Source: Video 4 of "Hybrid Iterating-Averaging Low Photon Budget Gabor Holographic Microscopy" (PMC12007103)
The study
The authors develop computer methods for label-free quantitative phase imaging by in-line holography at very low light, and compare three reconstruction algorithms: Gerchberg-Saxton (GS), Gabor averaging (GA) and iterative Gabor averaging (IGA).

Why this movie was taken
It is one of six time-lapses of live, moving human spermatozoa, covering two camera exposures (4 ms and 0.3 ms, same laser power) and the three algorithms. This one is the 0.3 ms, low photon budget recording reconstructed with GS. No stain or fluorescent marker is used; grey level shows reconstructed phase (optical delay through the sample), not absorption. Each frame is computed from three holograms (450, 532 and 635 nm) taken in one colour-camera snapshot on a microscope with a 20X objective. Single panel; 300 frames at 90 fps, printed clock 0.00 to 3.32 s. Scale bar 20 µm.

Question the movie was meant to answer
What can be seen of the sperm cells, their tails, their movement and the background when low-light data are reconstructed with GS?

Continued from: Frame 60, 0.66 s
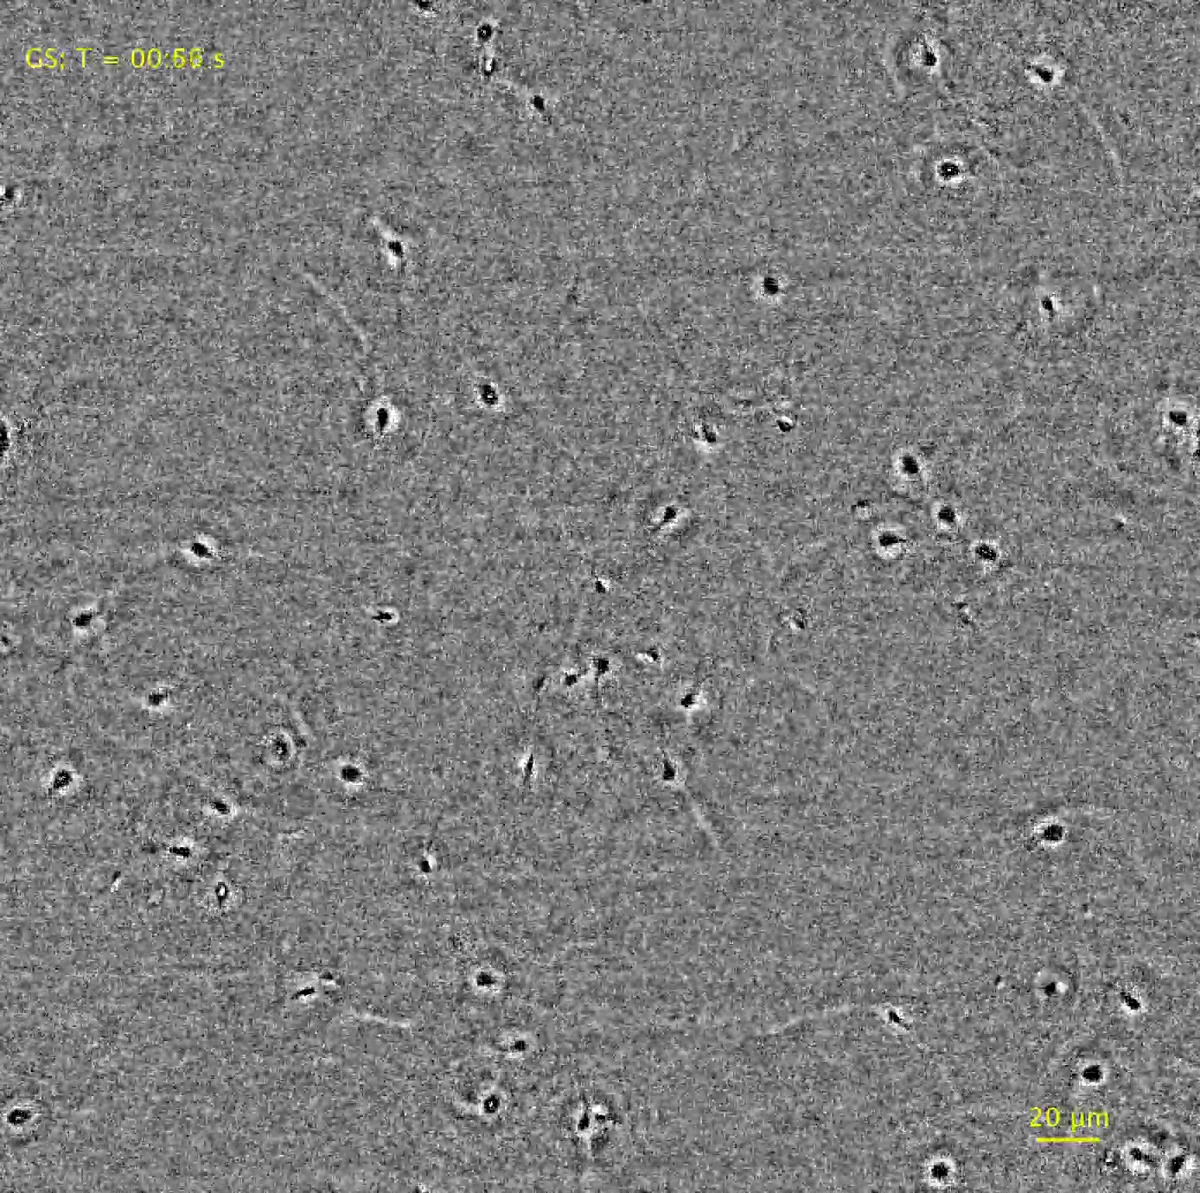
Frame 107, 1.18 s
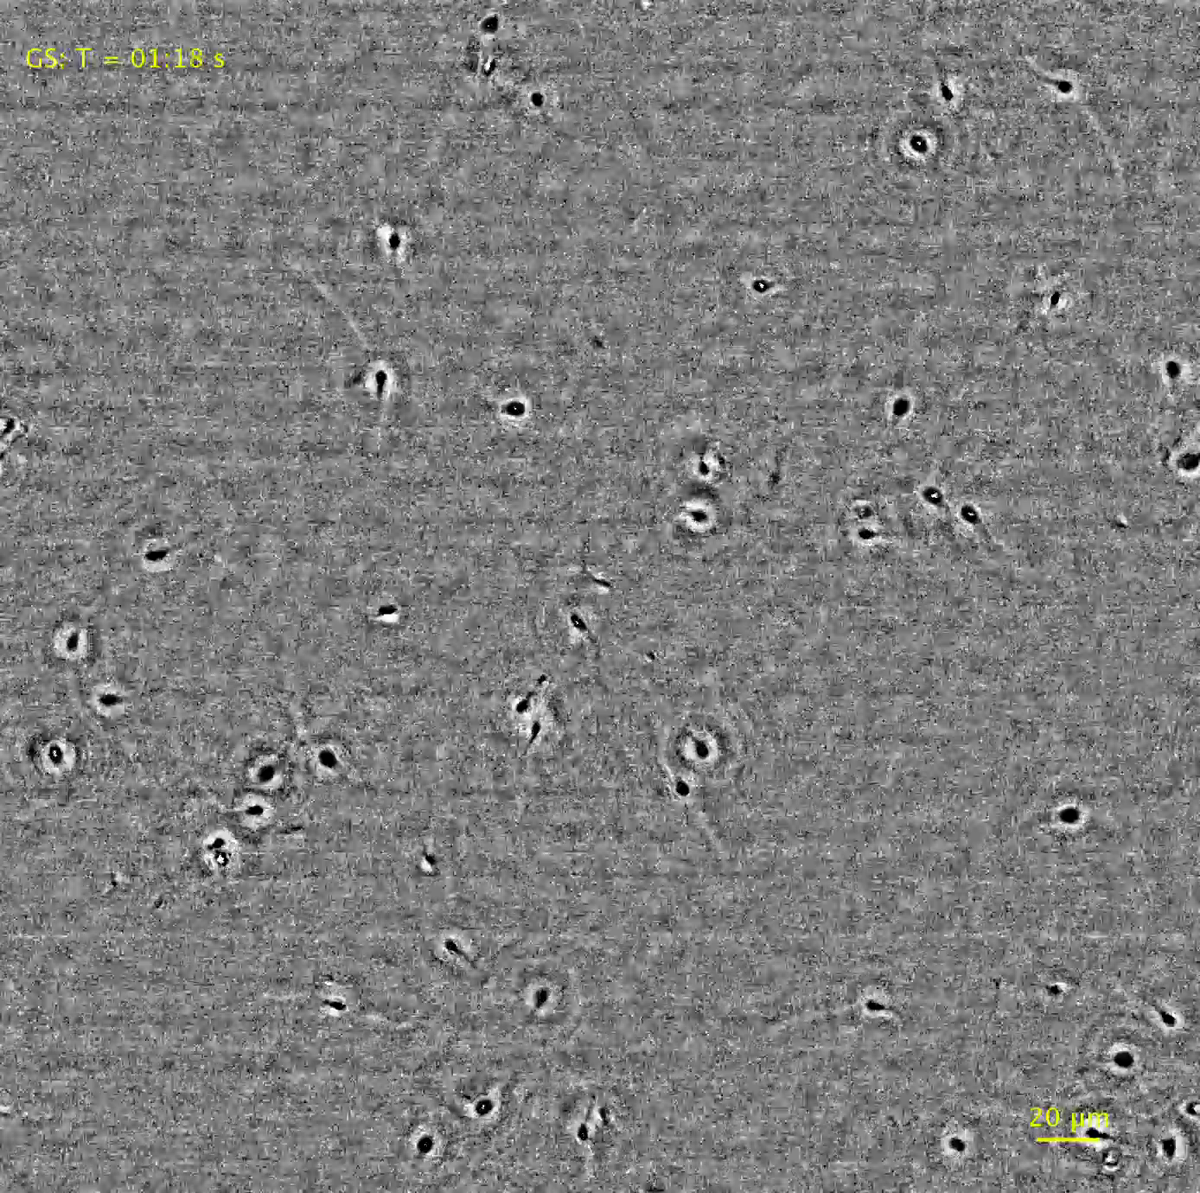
The motile sperm kept swimming over this half second, most by about 4-16 µm, a median of about 20 µm/s, so the speed noted earlier holds. Their heads also wobble from side to side as they go, by nearly 2 µm and typically 5-10 times per second. In other work head wiggling is used as a proxy for the flagellar beat [PMC8249298], so these tails probably beat at about that rate. Neighbours still take different headings, as self-propelled cells would. On the left, two cells moved about 14-15 µm leftward, one of them trailing a faint tail. The upper-left cell advanced about 11 µm toward the top of the field; its neck swings from frame to frame, but the pale strip now behind it lies along the path it has just swum and has reversed contrast, so I cannot call it the flagellum. A few heads still hold their place, including one left of centre, so they are probably immotile or stuck.

The long filaments have not moved, and several lie directly ahead of advancing cells: at upper left, upper right, below the centre and at lower right. Stuck or detached tails are therefore less likely. They are more probably ghosts of the cells' swimming paths left by background correction, which I could test by seeing whether heads follow them.

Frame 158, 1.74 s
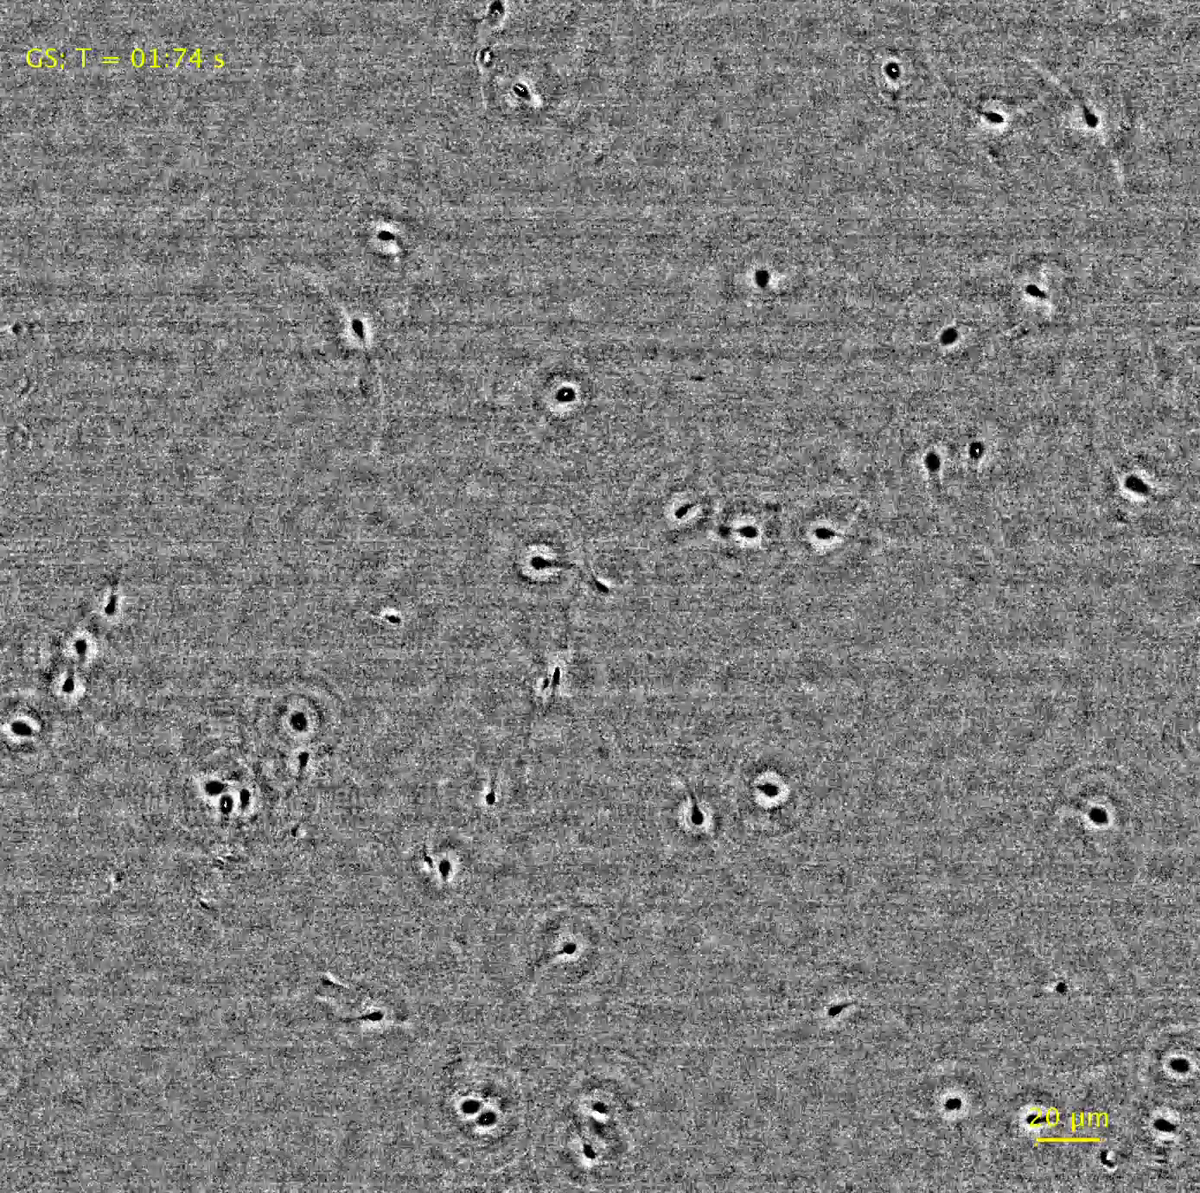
The main event is in the recording: just after 1.3 s nearly every swimming head jumps about 4-10 µm within one 11 ms frame step, while immotile ones stay put. That would need several hundred µm/s in every swimmer at once, so roughly 0.3 s of swimming is probably missing and the clock does not show it. Cells that seem to change partners or appear in new places here were simply swimming during the gap.

The path test now has an answer: heads are moving along the long filaments. The upper-left cell advanced about 18 µm and the upper-right one about 13 µm, each along its filament, leaving part of it ahead and part behind. The matching cells at lower left and lower right moved about 12 µm along theirs. These lines are therefore most likely path ghosts rather than flagella or detached tails; only short segments that bend with the neck and share its contrast are secure.

Without the jump, these cells made about 14-21 µm/s, close to their earlier speeds. Left of centre, one head swings from steep to nearly horizontal in about 60 ms and its proximal tail emerges behind it, as a beating, possibly rolling, cell would show. A few heads moved under 3 µm, probably stuck or immotile. If the correction subtracts a time average, such cells would be partly erased and undercounted.

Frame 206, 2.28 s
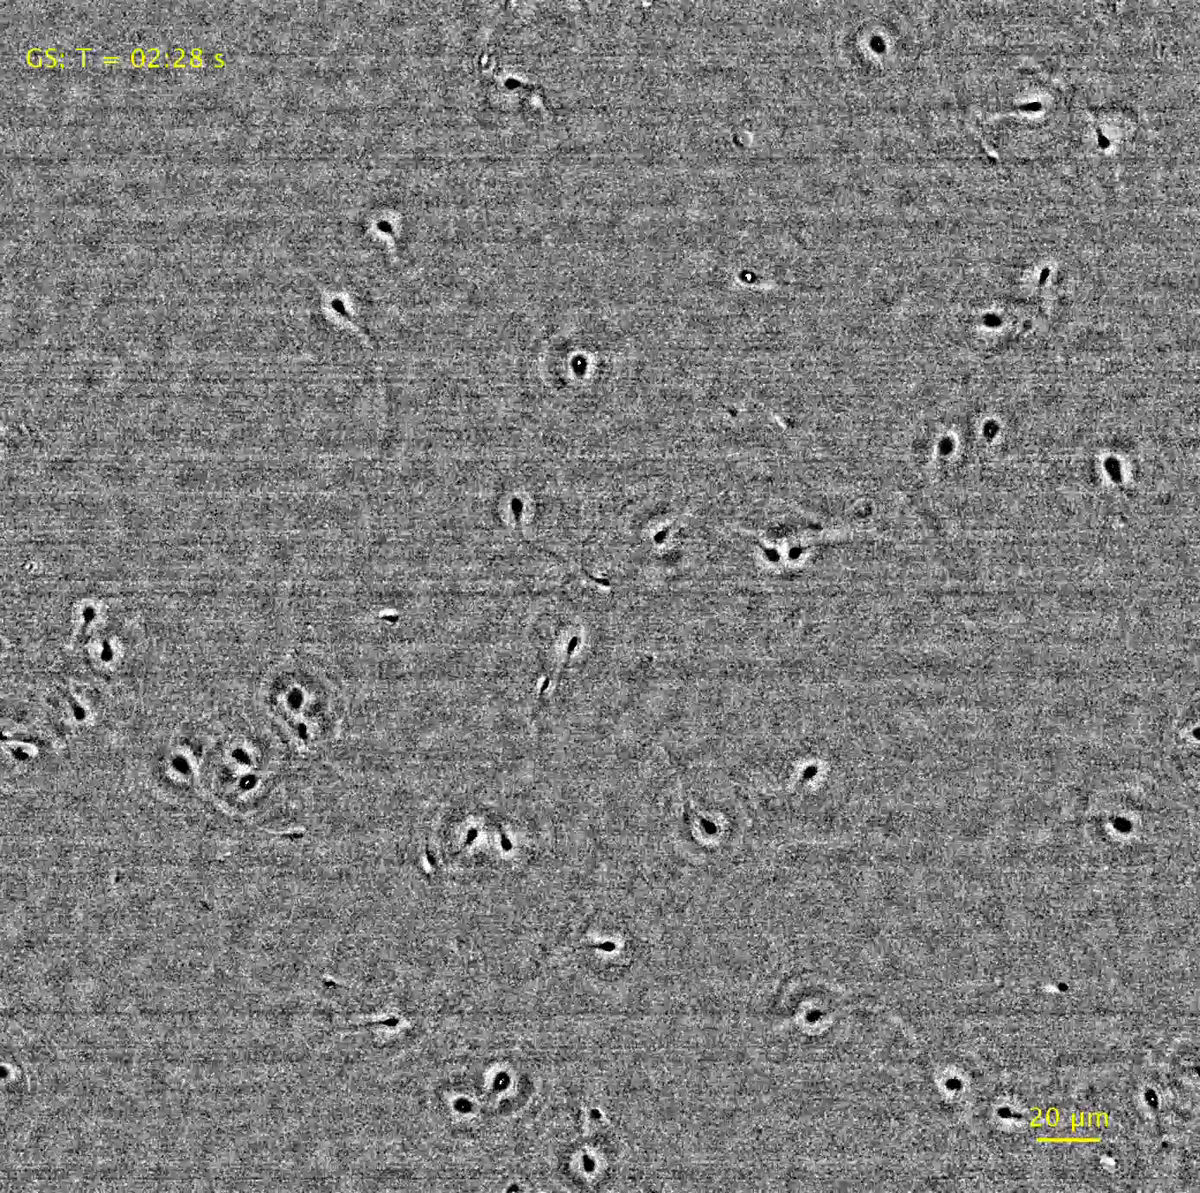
Motile sperm keep swimming independently: close neighbours separate or converge, so they are not bound together. Likely matches give net displacements of mostly 5-18 µm, or about 10-34 µm/s. In the lower-left knot, three crowded heads spread apart. Right of centre, two cells close head to head, narrowing their gap from about 24 to 7 µm, with faint tails trailing on opposite sides. Whether they touch is unclear, since they may differ in depth.

Near the centre, another cell swings from a leftward to an upward heading and advances about 18 µm. Below and right of the centre, a second swimmer turns steadily from a sideways to an upward heading along a smooth arc. Such curved paths are expected where an asymmetric flagellar beat is not averaged out by rolling, as shown in mouse sperm [PMC4354980]. Just below the first of these, a swimmer leaves an overlapping small object that stays put. That object and several slim ones are probably stuck or immotile sperm, or debris.

The upper-left cell moves only about 9 µm, or 16 µm/s, against about 21 µm/s over the uninterrupted parts of the previous interval, so its advance is somewhat uneven. The curved line behind it stays fixed, supporting the path-ghost reading.

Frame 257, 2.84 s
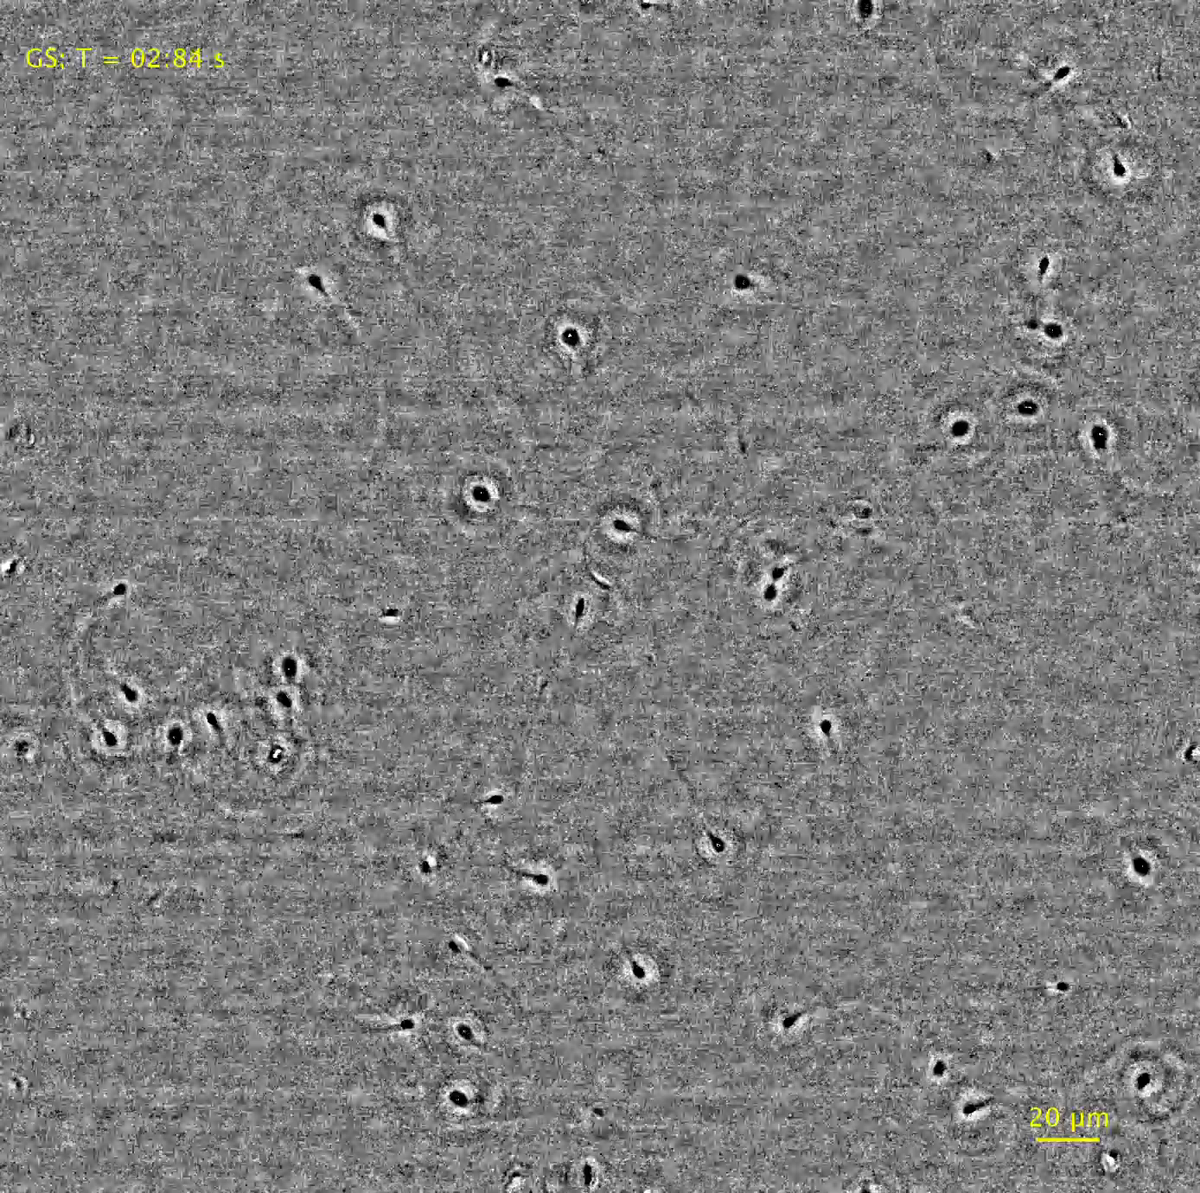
Motile sperm are still progressing: likely matches give net advances of mostly 4-15 µm, up to 19 µm, or about 8-34 µm/s, so the population shows no clear slowing. Several small simultaneous hops early in the interval suggest a few missing frames, so these are upper estimates. Some close neighbours separate. Low in the centre, two heads about 11 µm apart are now nearly 30 µm apart, and one of them yaws from steep to almost horizontal within about 80 ms as its flagellum beats.

The head-to-head pair right of centre behaves differently. The two heads turn to point the same way, close to about 5 µm while lying side by side, and are again about 7 µm apart at the end, when the line joining them has turned by roughly 70° and the pair has shifted about 10 µm. Cells passing at these speeds should have separated, so they are probably in contact or held by the flow each generates. At lower left, two other heads keep their spacing while moving about 10 µm together, perhaps by chance. My blanket statement that neighbours are not bound was therefore too strong.

The swimmer on the smooth arc below and right of the centre keeps turning the same way and now heads straight up. Several slim objects remain in place, still probably immotile sperm or debris.

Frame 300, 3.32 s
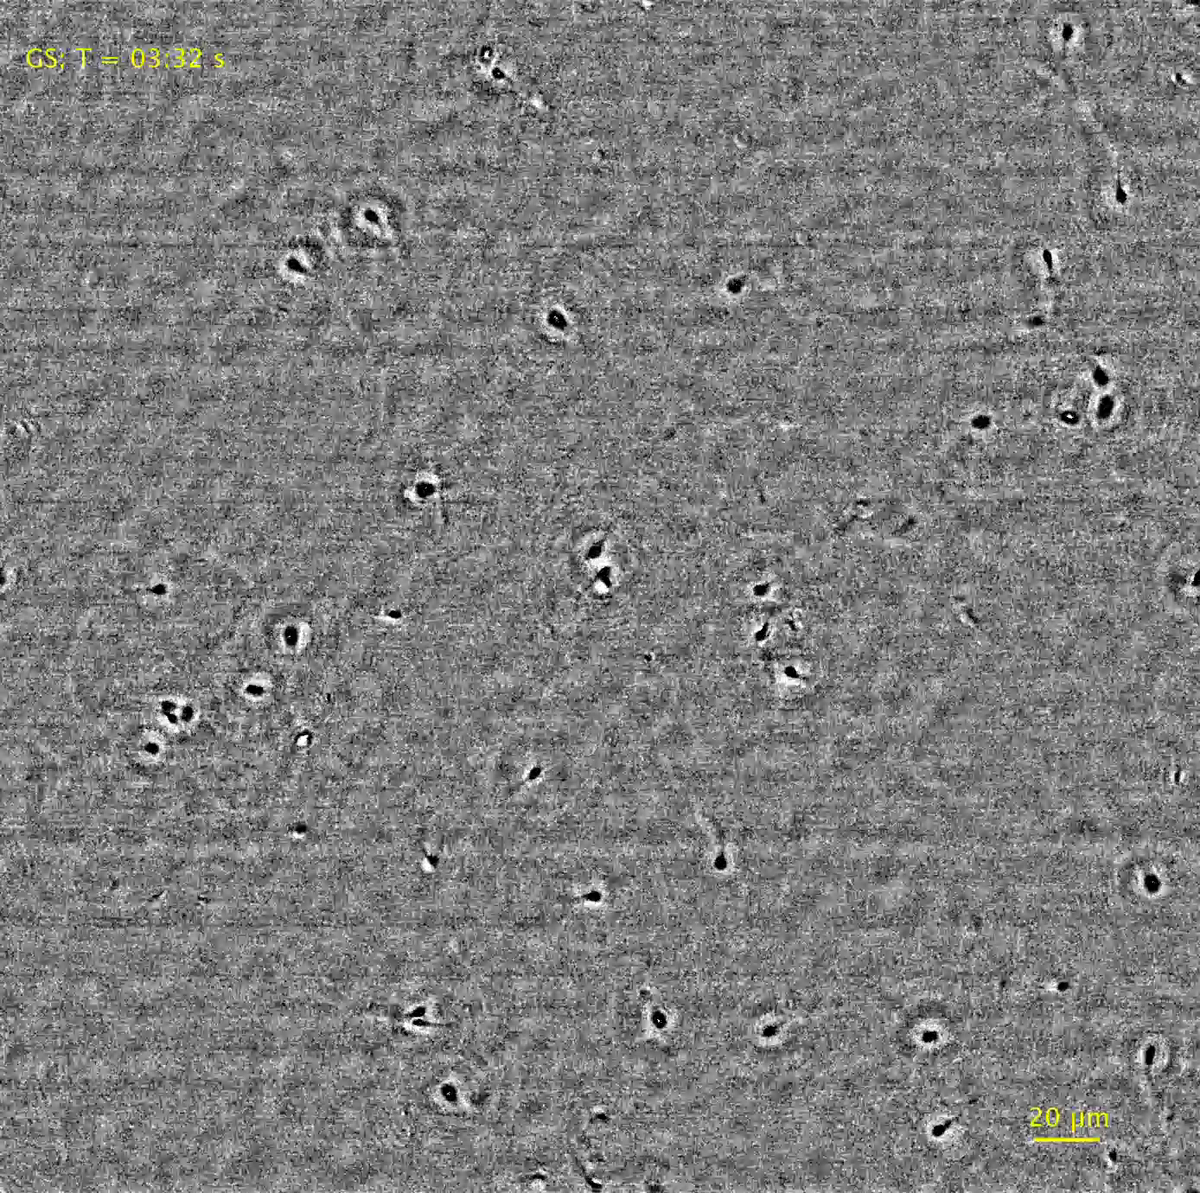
Motile sperm still swim to the last frame: likely matches give net advances of mostly 4-17 µm, with a maximum near 20 µm. Dividing by the printed 0.48 s would overstate their speed, because around 3.0 s all swimmers hop forward together in several frame steps, as if about 0.15-0.2 s were missing. Allowing for that, most made about 6-26 µm/s, with no clear slowdown. A cell left of the centre covers about 18 µm leftward, while the upper-left cell makes about 8 µm and its neighbour only about 2-3 µm.

Independent headings bring some cells together. Near the right edge, three heads gather within about 15 µm, and at lower left two nearly touch, though depth could hide a gap. These could be chance crossings; nothing here shows attraction.

The head-to-head pair has parted, its gap widening from about 7 to 13 µm, so any hold between them was brief. The swimmer on the smooth arc has nearly closed a full loop, ending about 18 µm from where it was in the first frame.

During the last 90 ms, heads change tilt and outline with little advance, fitting half to one beat. The long curved line behind the upper-left cell stays fixed, as a path ghost should. GS therefore preserves swimming and head yaw, but not a traceable wave along the distal flagellum.

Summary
Human sperm swim as dynein bends the axoneme of the flagellum in waves that push the head forward and make it yaw. From 0.00 to 0.08 s heads tilted by tens of degrees but moved only 1-3 µm. Tracked heads wobbled sideways by 1-2 µm, typically 5-10 times per second, while motile cells advanced at a median of about 17-20 µm/s on independent headings to the last frame. Many paths are curved; one cell nearly closed a loop about 40 µm across.

The clock cannot be fully trusted. Just after 1.3 s nearly every swimmer jumps 4-10 µm in one frame step, about 0.3 s of swimming, and smaller common hops occur near 0.3, 2.4-2.5 and 3.0 s. The main jump is also present in the IGA version, so it comes from the recording, not from GS. Speeds across these gaps are overestimates.

The long pale filaments are path ghosts. They have the opposite contrast to heads and tails, and the pale line lies along a cell's path both before its head arrives and after it leaves. This fits subtraction of a whole-recording average. Nearly still cells show paired dark and pale images, as partial subtraction would give.

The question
The movie answers this partly. GS keeps heads, their orientation, their wobble and their tracks throughout. Midpieces and proximal tails bend with the neck, and tails of about 30 µm appear in single frames (0.02, 0.03 and 0.06 s), but they come and go. The distal flagellum mostly sinks into grain and changing horizontal banding, so I could not follow a wave along it. Rings from residual diffraction and ghost paths can pass for cell structure or tails. GS therefore supports head tracking and beat-rate estimates, but not waveform analysis. In the same early frames, IGA shows the thin tails for longer and with less grain. The 4 ms GS recording, of another field, is smoother with clearer tails, yet has the same pale ghosts, so they are not caused by low light.

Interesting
First, one swimmer below and right of the centre turned steadily through roughly 300° over about 115 µm, ending 18 µm from its start, while other cells curved less and in either direction. An asymmetric beat without rolling could do this; mouse sperm that do not roll circle in this way [PMC4354980]. Confidence in the path is high, in the cause low; imaging the flagellum and head roll in three dimensions would test it.

Second, in the kymograph a slow cell, netting about 4 µm/s, rocks sideways roughly every 0.3 s, slower than its neighbours' wobble. This could be slow rolling or a weak, low-frequency beat. Confidence is moderate; high-speed tail imaging would test it.

Third, a head near the top held its place until about 0.7 s and then crept away, about 16 µm by 3.32 s. It may have detached from the glass or begun beating more effectively. Confidence is moderate in the movement and low in the cause; non-stick coatings would test adhesion.

Fourth, two heads that met near 2.28 s turned side by side, stayed within about 5-7 µm until about 3.0 s, then parted. Brief contact or flow coupling could explain this. Confidence is low; three-dimensional tracking against chance encounters would test it.

